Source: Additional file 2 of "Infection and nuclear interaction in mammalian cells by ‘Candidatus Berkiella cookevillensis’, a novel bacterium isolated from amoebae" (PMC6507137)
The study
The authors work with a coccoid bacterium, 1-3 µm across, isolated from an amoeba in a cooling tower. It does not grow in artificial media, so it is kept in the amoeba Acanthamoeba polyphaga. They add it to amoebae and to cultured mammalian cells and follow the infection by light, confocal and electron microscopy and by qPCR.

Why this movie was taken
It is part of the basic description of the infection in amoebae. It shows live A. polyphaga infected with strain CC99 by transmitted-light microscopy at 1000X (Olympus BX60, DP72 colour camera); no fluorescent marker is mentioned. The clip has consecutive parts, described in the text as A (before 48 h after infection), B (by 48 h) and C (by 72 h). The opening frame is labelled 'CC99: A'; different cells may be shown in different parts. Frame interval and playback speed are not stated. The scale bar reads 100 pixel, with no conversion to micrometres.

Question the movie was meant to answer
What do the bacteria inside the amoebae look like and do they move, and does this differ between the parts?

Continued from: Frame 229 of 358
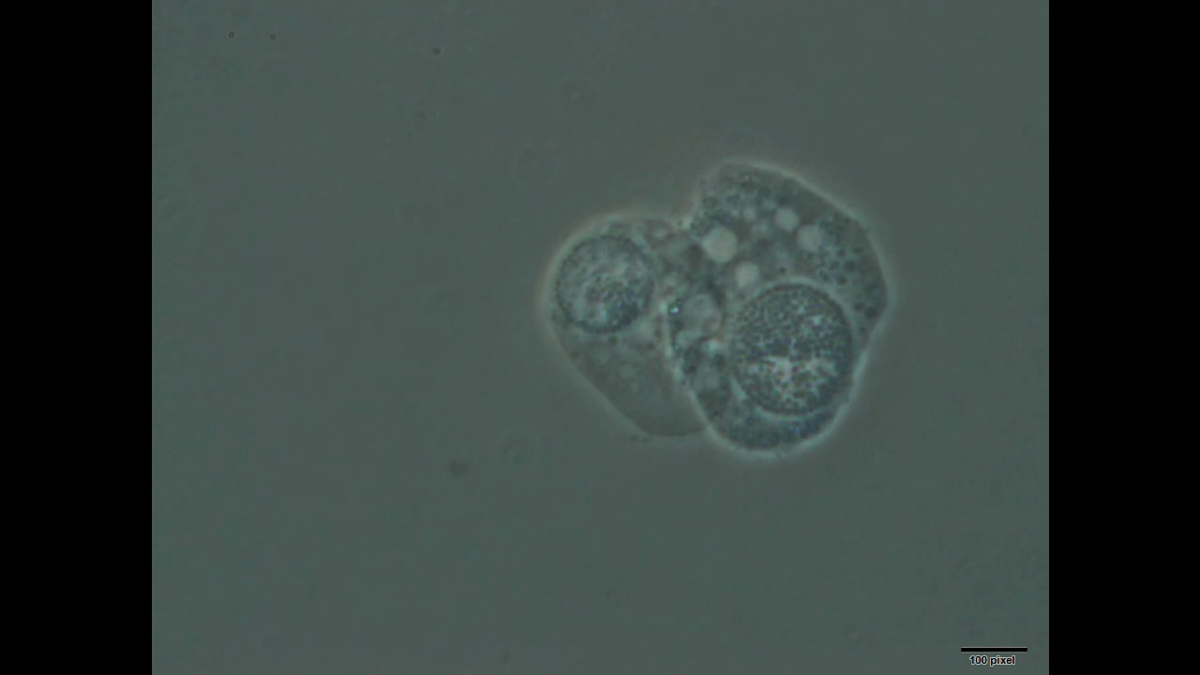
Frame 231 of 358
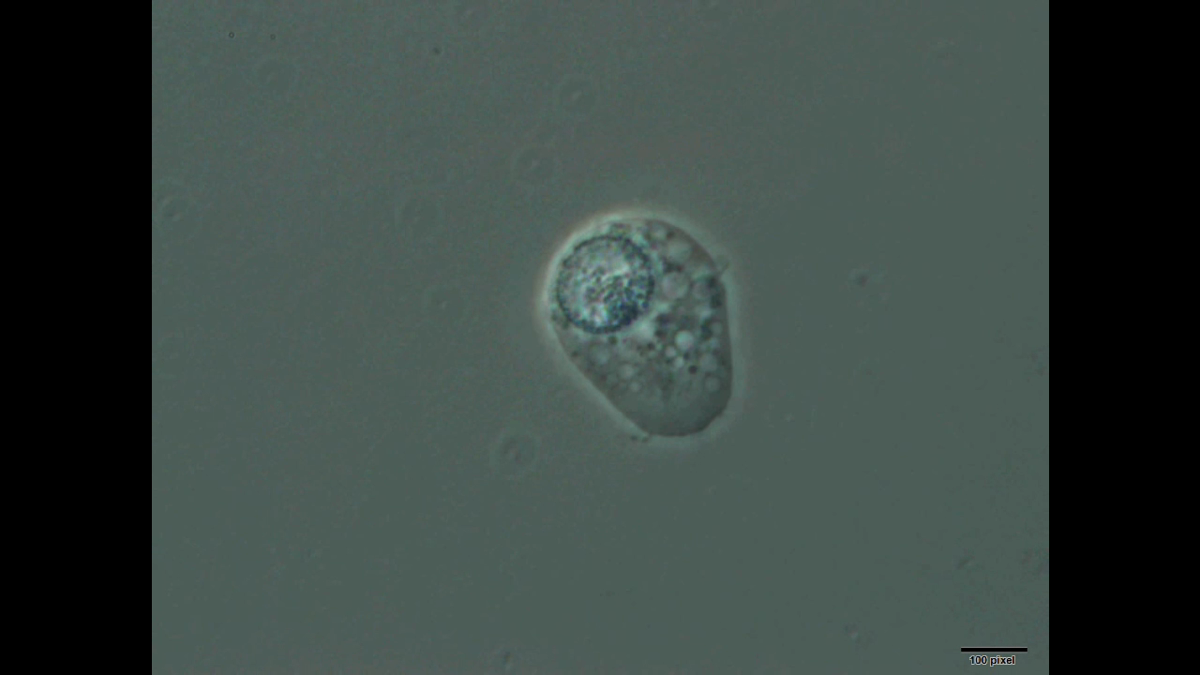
By 72 h (part C, now seen alone), this amoeba still confines its granules, probably CC99, within a sharply bordered round compartment. Dark granules line its rim and crowd the half facing the cell body, while the other half is paler and sparser. If that pale region is fluid, these bacteria have more open space than those in part B, though a host remnant could also fill it. The dissolve between clips hides any movement so far.

My impression of a depleted cytoplasm was wrong and came from the fading overlap: the host is full of clear vacuoles and small dark granules, which could be food vacuoles, reserves or stray bacteria. No separate nucleus with a nucleolus is evident, so an infected nucleus remains plausible. The compartment sits at one end and a smooth, granule-free zone at the other, probably actin-rich hyaline cytoplasm of a polarised cell. Few acanthopodia show, but the host's border is continuous, without lysis.

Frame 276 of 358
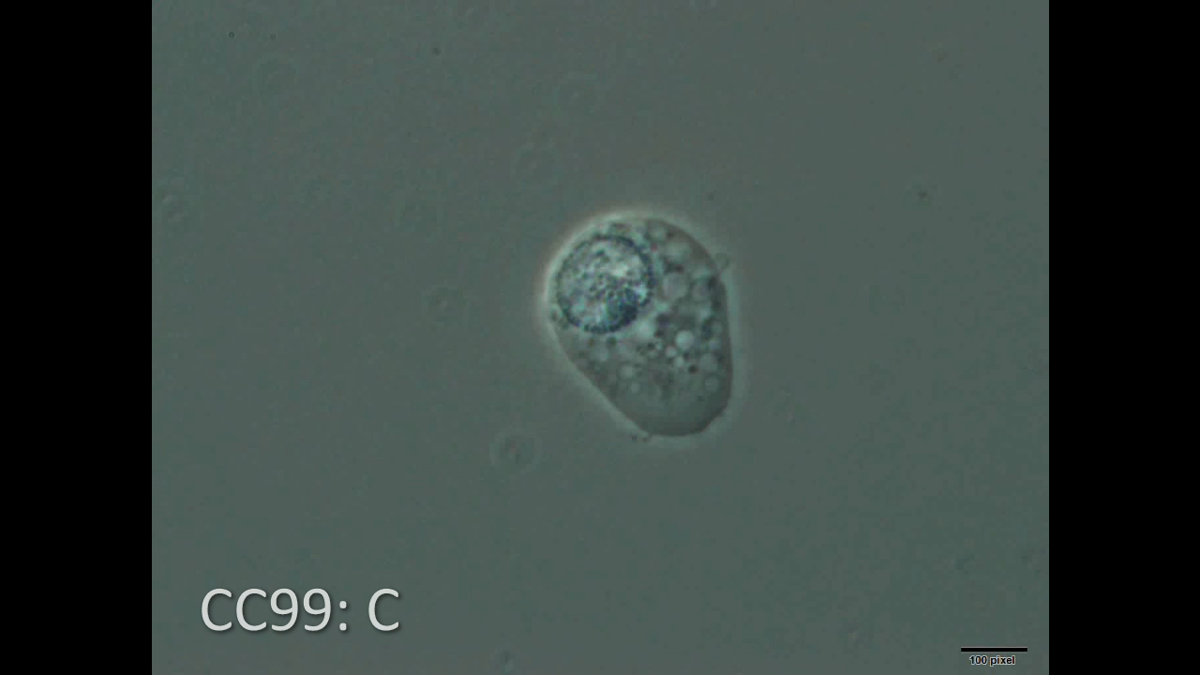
The bacteria, if these granules are CC99, are now in vigorous motion through nearly the whole compartment. Outside one dense wedge, the pattern of granules and pale patches changes substantially from each frame to the next, too fast to follow any granule. The pale patches are therefore momentary openings between moving cocci, which makes a solid host remnant there unlikely. The wedge, on the side facing the cell body, is the exception: its granules hold nearly the same places, so those cocci are probably packed, adherent or jammed. The neighbouring vacuoles and cytoplasm barely change, so host movement cannot be the cause.

This is far faster and wider than in part B, where only cocci beside the fluid shifted. Looser packing could release Brownian motion. CC99 is also reported to swim with a single polar flagellum (PMC9803151), and active swimming fits well, but it is not proven without tracking or known timing. The dark-lined border keeps its size, though beads along it come and go, and no bacterium crosses it. The host neither crawls nor lyses.

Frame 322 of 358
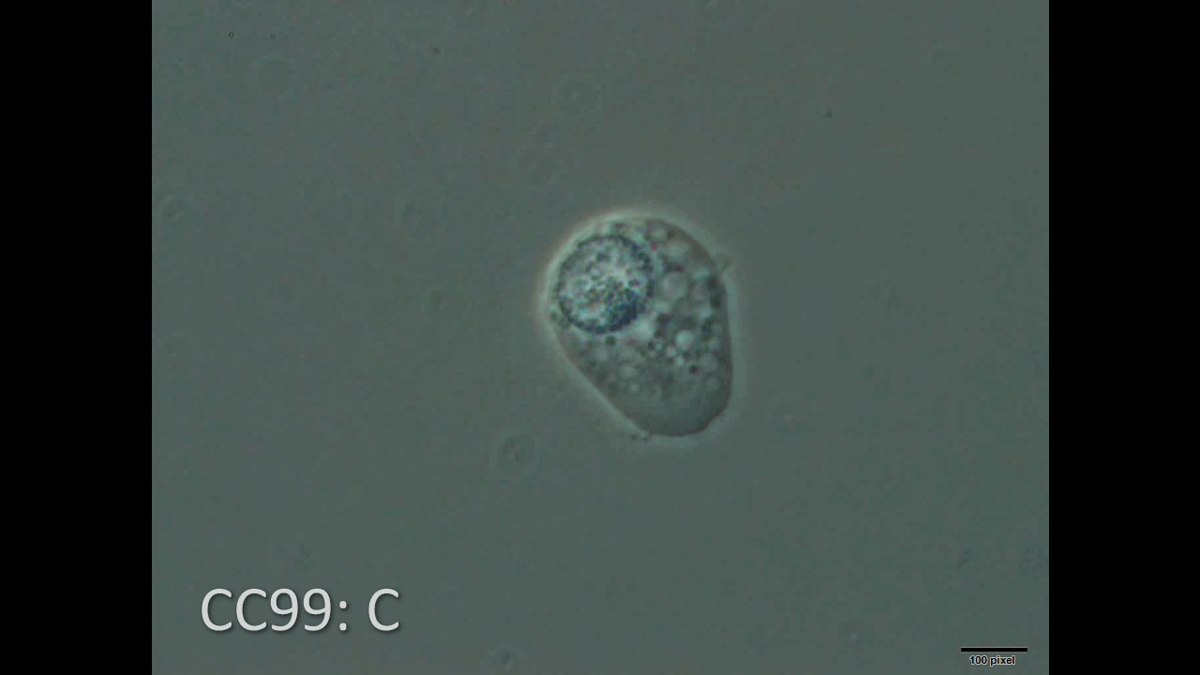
The bacteria, if these granules are CC99, keep churning inside a compartment that holds its size and round border. Outside the dense wedge facing the cell body, clearings form and fill within one or a few frames, including those beside the wedge, so no opening lasts or marks a stage. The movement is as fast and as widespread as in the preceding interval, which suggests a sustained state and not a burst.

The wedge persists with its granules nearly in place, so motion is not uniform: mobile cocci swarm around a stationary group. Those cocci may be crowded together, adherent or settled. The dark granular rim also largely persists, so some bacteria may be held against the membrane while inner ones move freely, although host organelles pressed against its outside could look similar. Brownian motion and active swimming cannot be separated here.

The host's vacuoles, smooth zone and outline barely change, so movement is concentrated in the bacterial compartment. No granule is seen crossing its border, and the host neither crawls nor lyses.

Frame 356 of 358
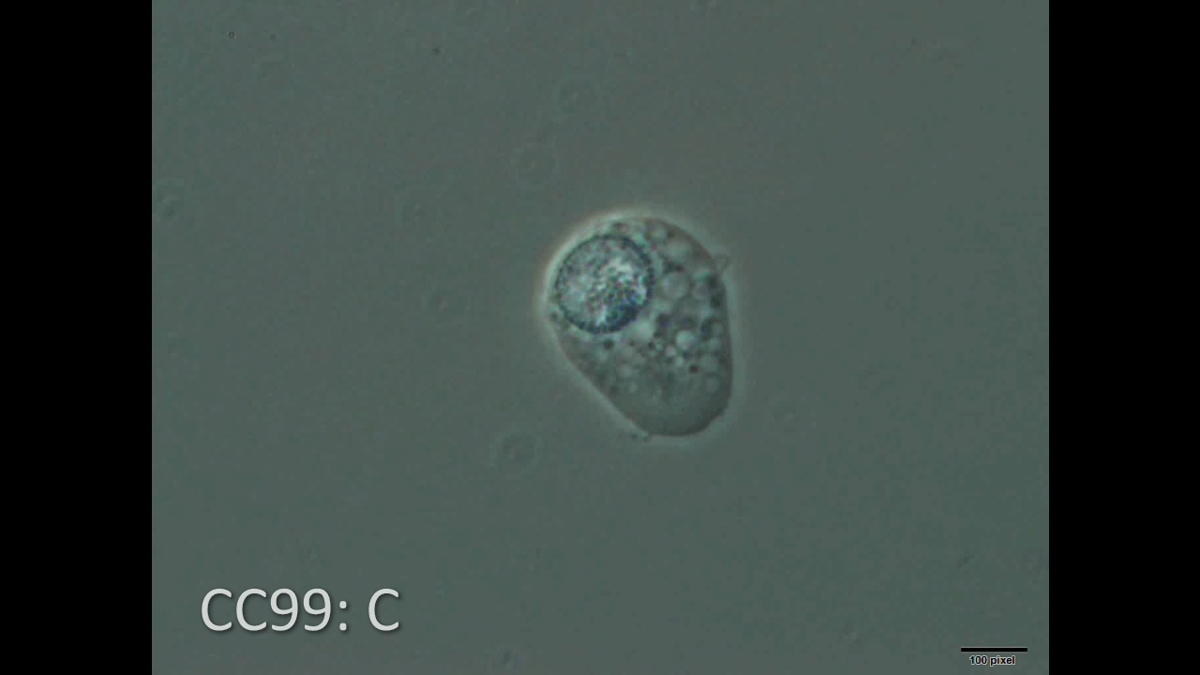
The bacteria, if these granules are CC99, keep swarming through the fluid around a group that still does not move. The dense wedge facing the cell body holds its darkness and most of its granule pattern to the end of the interval, while bright clearings flicker beside it and fine granules sweep through the rest of the compartment. Those stationary cocci are therefore persistently packed, adherent or jammed, and the free ones do not stir them loose. The beaded dark rim largely stays in place, consistent with bacteria or organelles held against the membrane.

The host's vacuoles, smooth zone and outline hold, with no lysis or escape. Across the parts, granules go from packed and still in A, to movement beside fluid gaps in B, to rapid movement nearly throughout in C. This suggests that the bacteria become mobile late in infection, as *Legionella* does before release (PMC5955191), but these are different cells with unstated frame timing, and neither swimming nor the nuclear location is proven here.

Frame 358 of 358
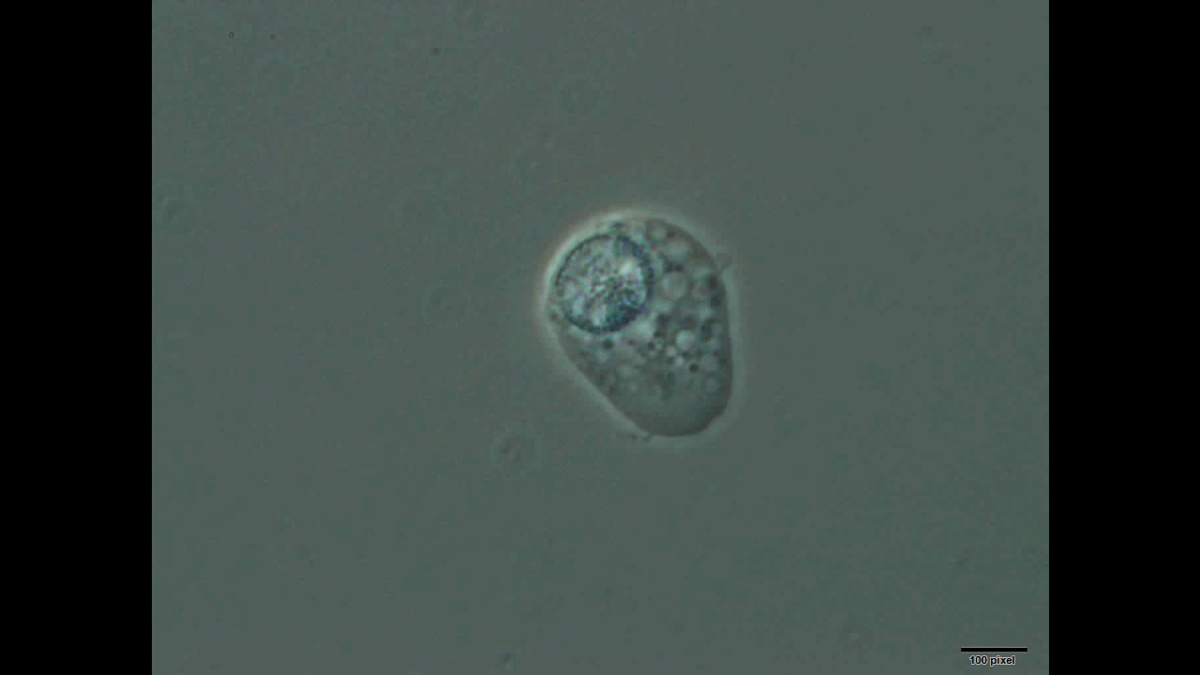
The bacteria, if these granules are CC99, are still in rapid motion as the movie ends. Over two frames, the bright clearings shrink to a main patch near the border beside the large vacuoles, and dark granules appear near the far rim, while the dense wedge facing the cell body again holds its pattern. The change is no larger than the usual frame-to-frame turnover in this cell, so it is one more passing arrangement of mobile cocci and not a dispersal or a settling. It does not separate Brownian motion from active swimming.

The dark-lined border, the host's vacuoles and its smooth zone are essentially unchanged, so the bacteria remain contained and the host unlysed at the last view. Release, if it follows, lies beyond this recording.

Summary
*Acanthamoeba* normally engulfs and digests bacteria, but CC99 survives inside it and multiplies there. In each of the three hosts shown, granules, probably CC99, stay inside one large, round, bordered compartment. No separate nucleus with a nucleolus is evident, so this could be an infected nucleus or a vacuole; other work describes a bacteria-containing vacuole that associates with or enters the nucleus (PMC9803151).

In part A (before 48 h, frames 1 to about 129), the host is rounded and spiny with acanthopodia. Its granules are fine, crowded and still, shifting only as one block by about 3% of the compartment's width, while the host cytoplasm rearranges around them. One clear vacuole swells steadily, by about 5% in diameter, probably a filling contractile vacuole. In part B (by 48 h, about 133 to 227), distinct rounded bodies move beside a pale gap and at one small clearing, about a third of the compartment, while the rest stay put. In part C (by 72 h, about 231 to 358), granules move from frame to frame through nearly the whole compartment, around a dense wedge that stays still. Each host stays in place and unlysed, and no bacteria are seen leaving. The parts are separate cells joined by dissolves, and the frame interval is unknown.

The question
The movie answers this for these three cells. The intracellular bacteria look like small, dark, rounded granules confined to one compartment: finest and most crowded in A (frame 1), discrete with fluid-like gaps in B (133, 224), and unevenly spread with a dark rim and dense wedge in C (276, 358). Movement differs strongly. In A no independent movement is seen (1 to 129). In B it is local and slow (133 to 227). In C it is widespread and so fast that the freely moving region loses roughly 40% of its pattern match in a single frame (231 to 358), while host vacuoles in the same cell stay unchanged. Focus change or drift cannot explain this. One cell per part and unknown timing limit how far it can be read as a time course. No granule was tracked, so Brownian motion and swimming cannot be separated, although CC99 is reported to be motile by a polar flagellum (PMC9803151).

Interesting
1. Movement goes from none in A, to fluid-bordered in B, to nearly everywhere in C. Cocci beside open fluid in B still change far more slowly than those in C, so looser packing alone may not explain the difference; a switch to flagellar swimming late in infection is possible, if frame timing is the same. I am confident of the difference between these cells, much less of its cause. Tracking at known frame rates in many hosts, with killed bacteria, an energy poison or flagellar mutants as controls, would decide.

2. A dense wedge and most of a beaded dark rim persist in C (231 to 358) while other cocci swarm past. The wedge may be adherent, jammed or not yet motile; the rim may be bacteria tethered to the membrane, or organelles outside it. I am confident that the wedge stays still, but not why. Bacterial FISH with flagellin, mitochondrial and nuclear-envelope markers, plus electron microscopy, would decide.

3. The hosts in B and C show far fewer acanthopodia than the one in A and contain many clear vacuoles, yet stay intact. Infection may alter the cortex and membrane traffic, but cell-to-cell variation is equally likely, so confidence is low. Uninfected controls followed alongside single infected cells, with actin staining and contractile-vacuole timing, would test this.

